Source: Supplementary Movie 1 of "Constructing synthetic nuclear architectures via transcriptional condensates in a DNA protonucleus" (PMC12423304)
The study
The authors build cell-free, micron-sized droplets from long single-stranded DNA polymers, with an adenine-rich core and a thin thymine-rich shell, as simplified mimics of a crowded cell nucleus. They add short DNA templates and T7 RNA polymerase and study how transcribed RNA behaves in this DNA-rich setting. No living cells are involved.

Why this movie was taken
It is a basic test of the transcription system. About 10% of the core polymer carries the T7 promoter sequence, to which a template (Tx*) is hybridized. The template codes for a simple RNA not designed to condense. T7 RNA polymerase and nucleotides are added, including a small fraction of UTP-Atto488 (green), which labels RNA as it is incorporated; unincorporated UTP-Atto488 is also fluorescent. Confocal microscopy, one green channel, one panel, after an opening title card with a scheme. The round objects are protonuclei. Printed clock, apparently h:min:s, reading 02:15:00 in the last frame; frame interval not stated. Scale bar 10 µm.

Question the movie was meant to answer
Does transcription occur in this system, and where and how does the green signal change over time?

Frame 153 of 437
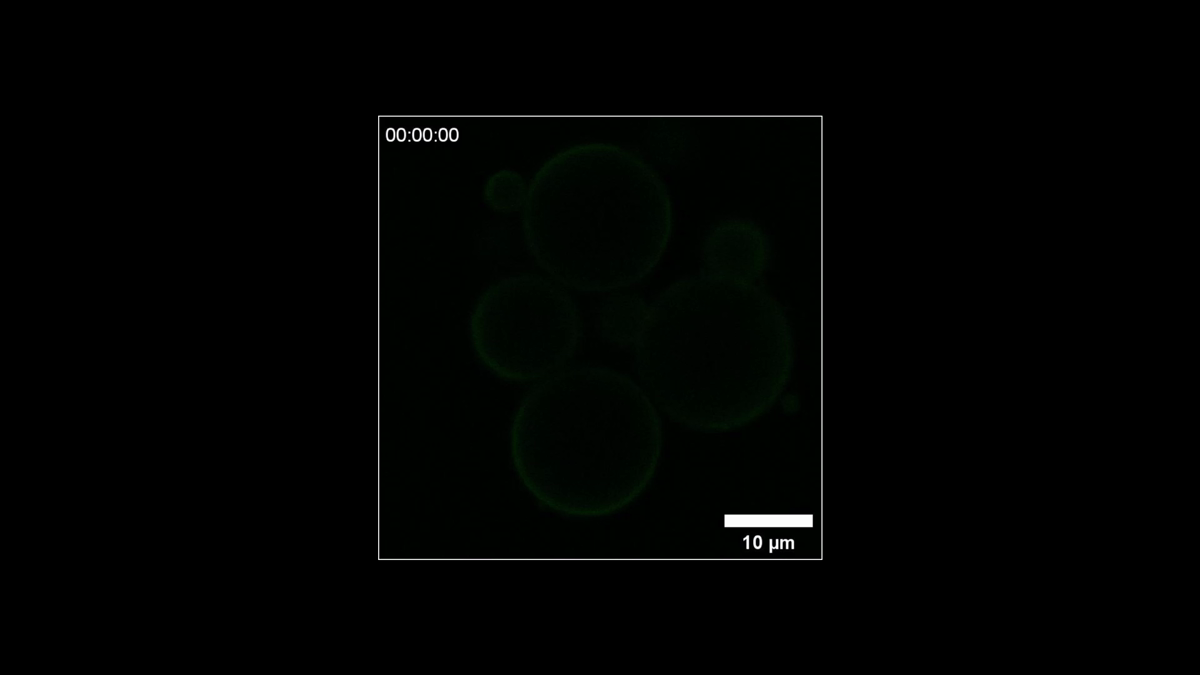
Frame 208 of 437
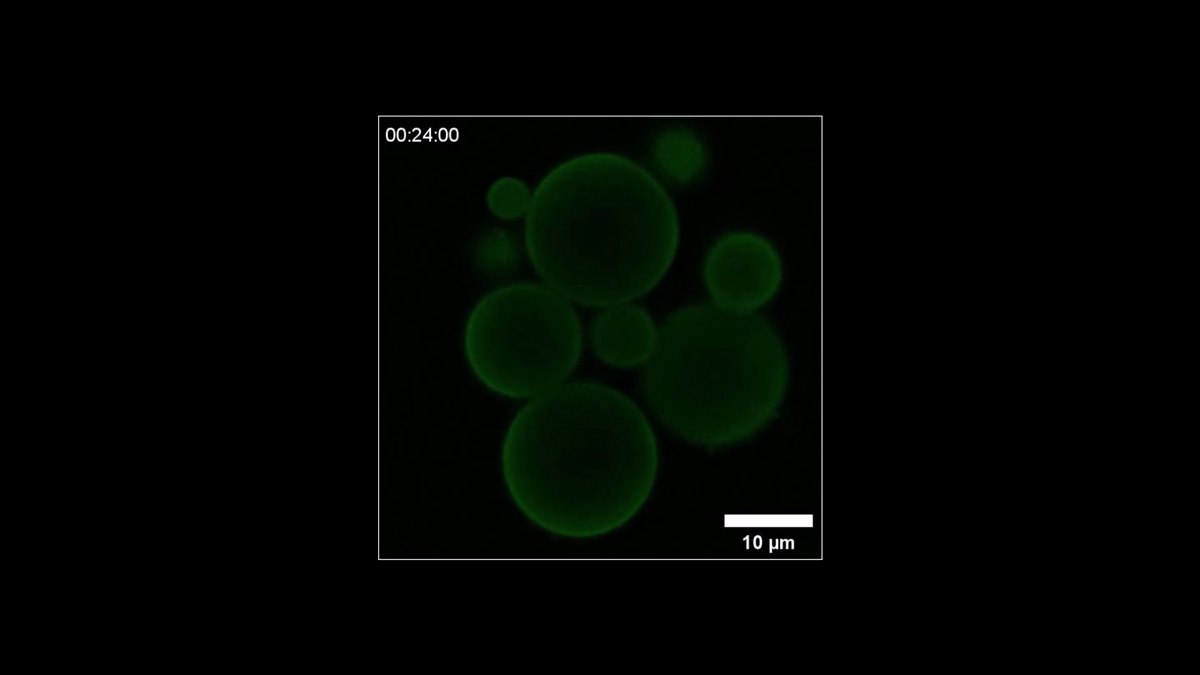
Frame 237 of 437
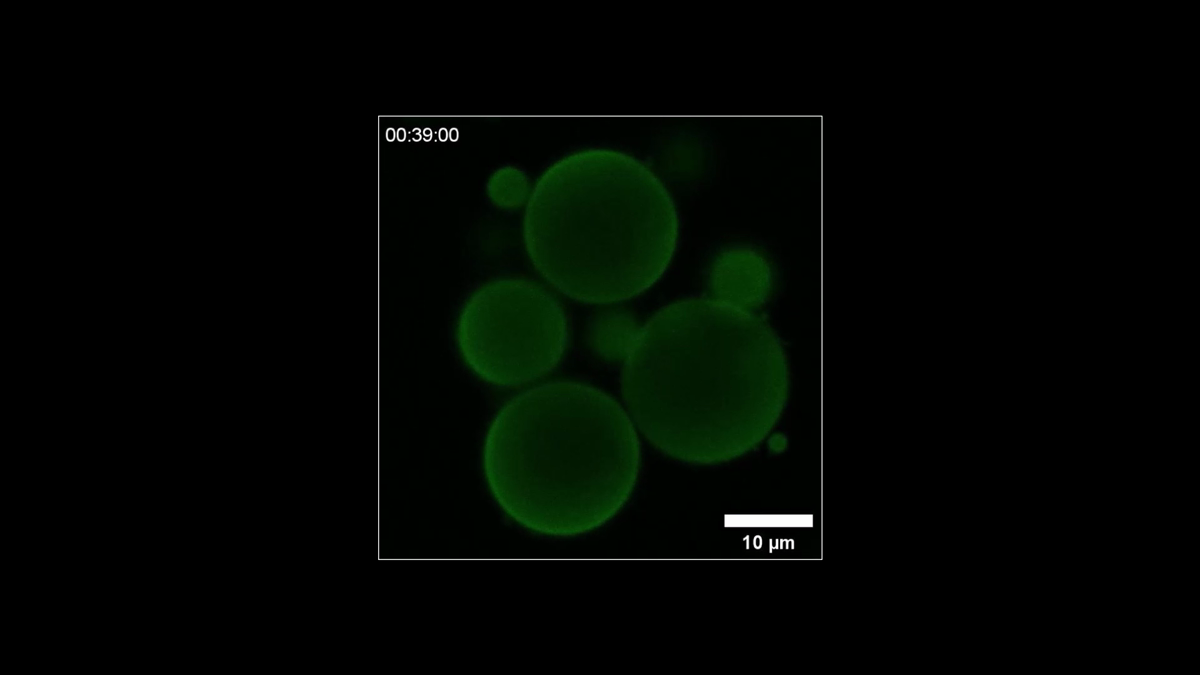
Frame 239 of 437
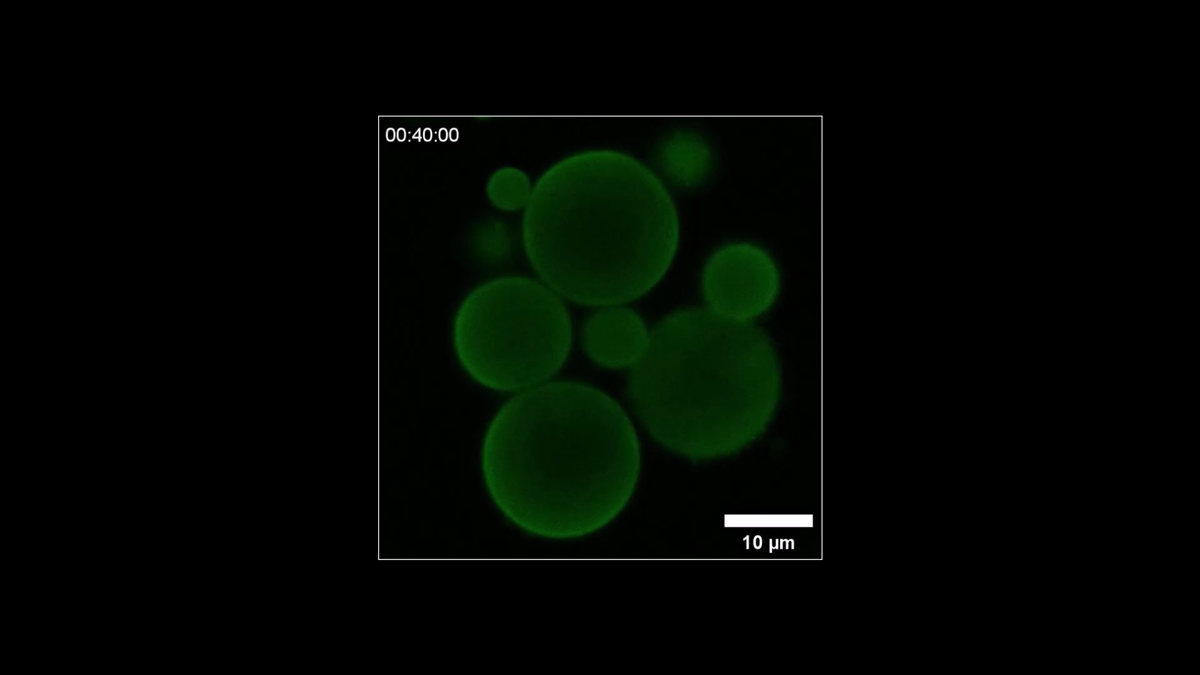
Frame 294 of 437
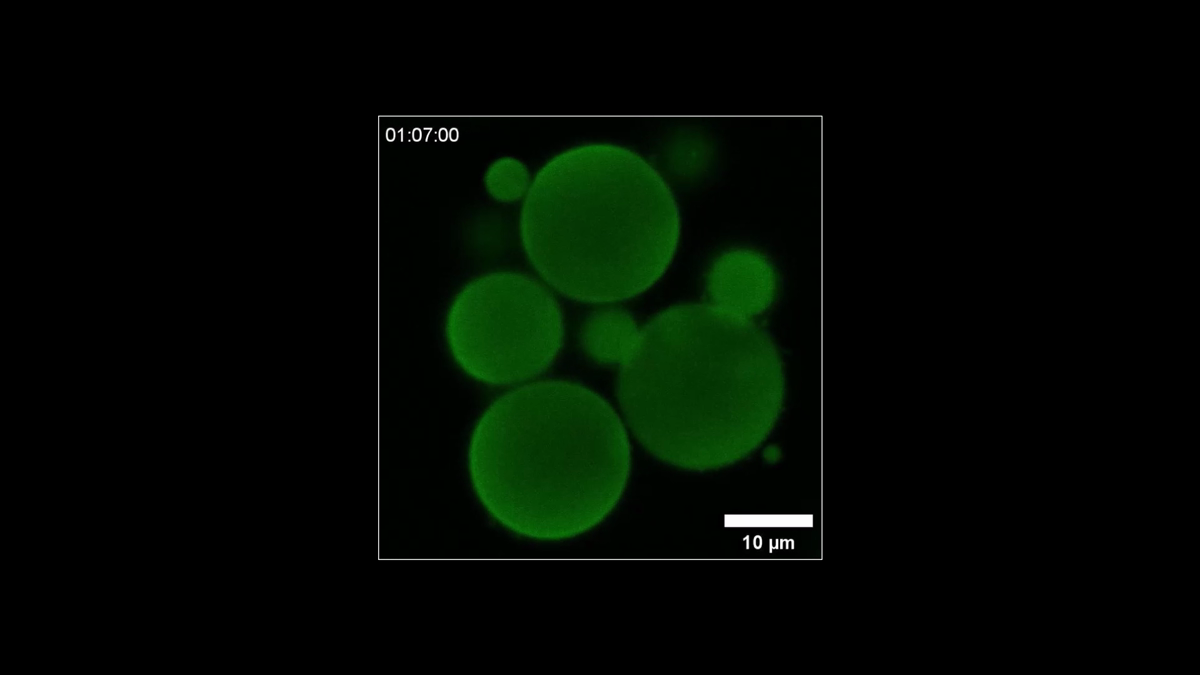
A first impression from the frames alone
Label enters the largest cores after a delay, then rises in parallel at all depths. Seen: a faint rim at time zero, centres almost dark for about ten minutes, then a rise at a rate close to that of the edge, leaving a nearly constant gap; smaller droplets fill earlier. Established: a free nucleotide should cross these distances within seconds. Inference: a slowly advancing supply of T7 RNA polymerase that binds DNA would give a delay followed by equal local rates. Inward spread of RNA from an active outer zone can also leave a steady gap, but should make brightening depend on size. The movie would then record how a polymerase invades a DNA-rich phase.

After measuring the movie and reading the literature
RNA glow fills DNA droplets from outside in
In the three large in-focus DNA droplets of one movie, green RNA signal starts at the edge, reaches the centre 12 to 19 minutes later and then rises about equally fast everywhere; slow entry of the RNA-making enzyme, already proposed and partly tested by the authors, fits this but the movie alone cannot prove it.

The movie cannot by itself say what diffuses. It has no labelled enzyme, preloading, bleaching or enzyme-free control, and the equation for polymerase entering slowly is identical to one for RNA spreading from a linearly filling rim.

What is seen is solid in outline. In 3 of 3 large, near-equatorial droplets the rim brightens from the start at about 1.1 grey levels per minute while the centre gains only 0.07-0.24 per minute for ten minutes, then speeds up and matches the rim by 35-50 minutes. Extrapolated lags are 19.1, 18.9 and 12.0 minutes for radii of 8.7, 8.8 and 6.4 um. The two small droplets fill sooner than the large ones, though the smallest is slightly later than the next. The first reader's constant gap is only a phase: it builds, stays level, then falls to about half in 3 of 3, and is absent in the smallest droplets.

Darkness at the start lies near the display floor. A clipping model nearly ties with slow entry in one droplet of three, but fits worse in the other two, and bands bright enough to escape the floor still speed up in 3 of 3. The delay is real in direction; its length is less certain.

A model with one production rate and one diffusion coefficient, 0.58 um2/min, fits the three large droplets to about one grey level; shell sources and label uptake alone fit worse. Evidence against a perfect account: the upper and left droplets prefer different coefficients, small droplets do not constrain it, the predicted lag of the 4.0 um droplet is too long, and the late closing of the gap is not captured.

The explanation is already in the source paper. The text ascribes edge-to-centre transcription to nucleotide consumption and uptake of polymerase and nucleotides, and says preloaded polymerase diminishes the gradient. The reviewers' file argues that polymerase first accumulates at the inner shell and that rates even out as it spreads, and shows the preloading images. Those used another RNA, more magnesium and far less nucleotide, so they support this reading without proving it for this movie. Plenty of nucleotide here, and equal late rates, make nucleotide shortage a lesser cause; that is inference. The published stills at 0, 60 and 135 minutes omit the lag.

What remains new is modest: lag, local rates and an apparent coefficient near 0.01 um2/s, from three droplets in one movie.

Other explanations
1. RNA spreads inward from an outer source (about 0.17 as dominant). Shell-source versions fit worse, best RMS 2.54 versus 1.14, but a linearly filling rim gives exactly the same curves and is not excluded.
2. Nucleotide limited by consumption (about 0.12 as dominant; may contribute). Authors name it together with polymerase uptake, and show peripheral KL1 RNA at low NTP. Against in this movie: NTP is high (2 mM each, NTP:template 2500:1), and central rates become equal to edge rates in 3 of 3. NTP was not varied for this RNA.
3. Display floor hiding a gradient that already existed at time zero (about 0.08). Nearly ties in one of three droplets overall (RMS 1.17 vs 1.13), worse in the other two and in the early period of all three; visible bands still accelerate in 3 of 3.
4. Slow uptake of free UTP-Atto488 without transcription (about 0.03). Step uptake fits badly, RMS 11.0; no no-enzyme movie exists. The faint rim at time zero could be dye uptake or RNA made before imaging.

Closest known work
PMC12423304 (source, opened): nearest. Same system, same edge-first order and same explanation, plus a preloading test with KL1. Left as new: only numbers for this movie (lag, local rates, apparent D in three droplets). PMC8023806 (passages opened): labelled T7 RNA polymerase localises to dense DNA brushes within minutes and RNA follows a few minutes later; brush only about 0.1 um high, so no depth. PMC10275875 (passages opened): restriction enzymes penetrate DNA nanostar droplets; cleavage and vacuoles, not transcription. PMC10393115 (opening lines only): transcription-translation in a condensate; spatial lag not checked.

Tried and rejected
Free-drift circle tracking lost the lower droplet; keyframe-guided tracking was checked on overlays. A first shell-source fit stuck at its starting width, so widths 0.15-4 um were scanned. An earlier claim of mine that D is consistent over radii 4.0-8.8 um was dropped: the small droplets do not constrain D. An earlier dismissal of clipping was softened after fitting it explicitly. Letting RNA move hardly improved the fit, but that does not prove RNA immobile because the model has an equivalent RNA-diffusion form. The right large droplet was left out as off-equator. Literature searches found no closer case; this is a limited search.

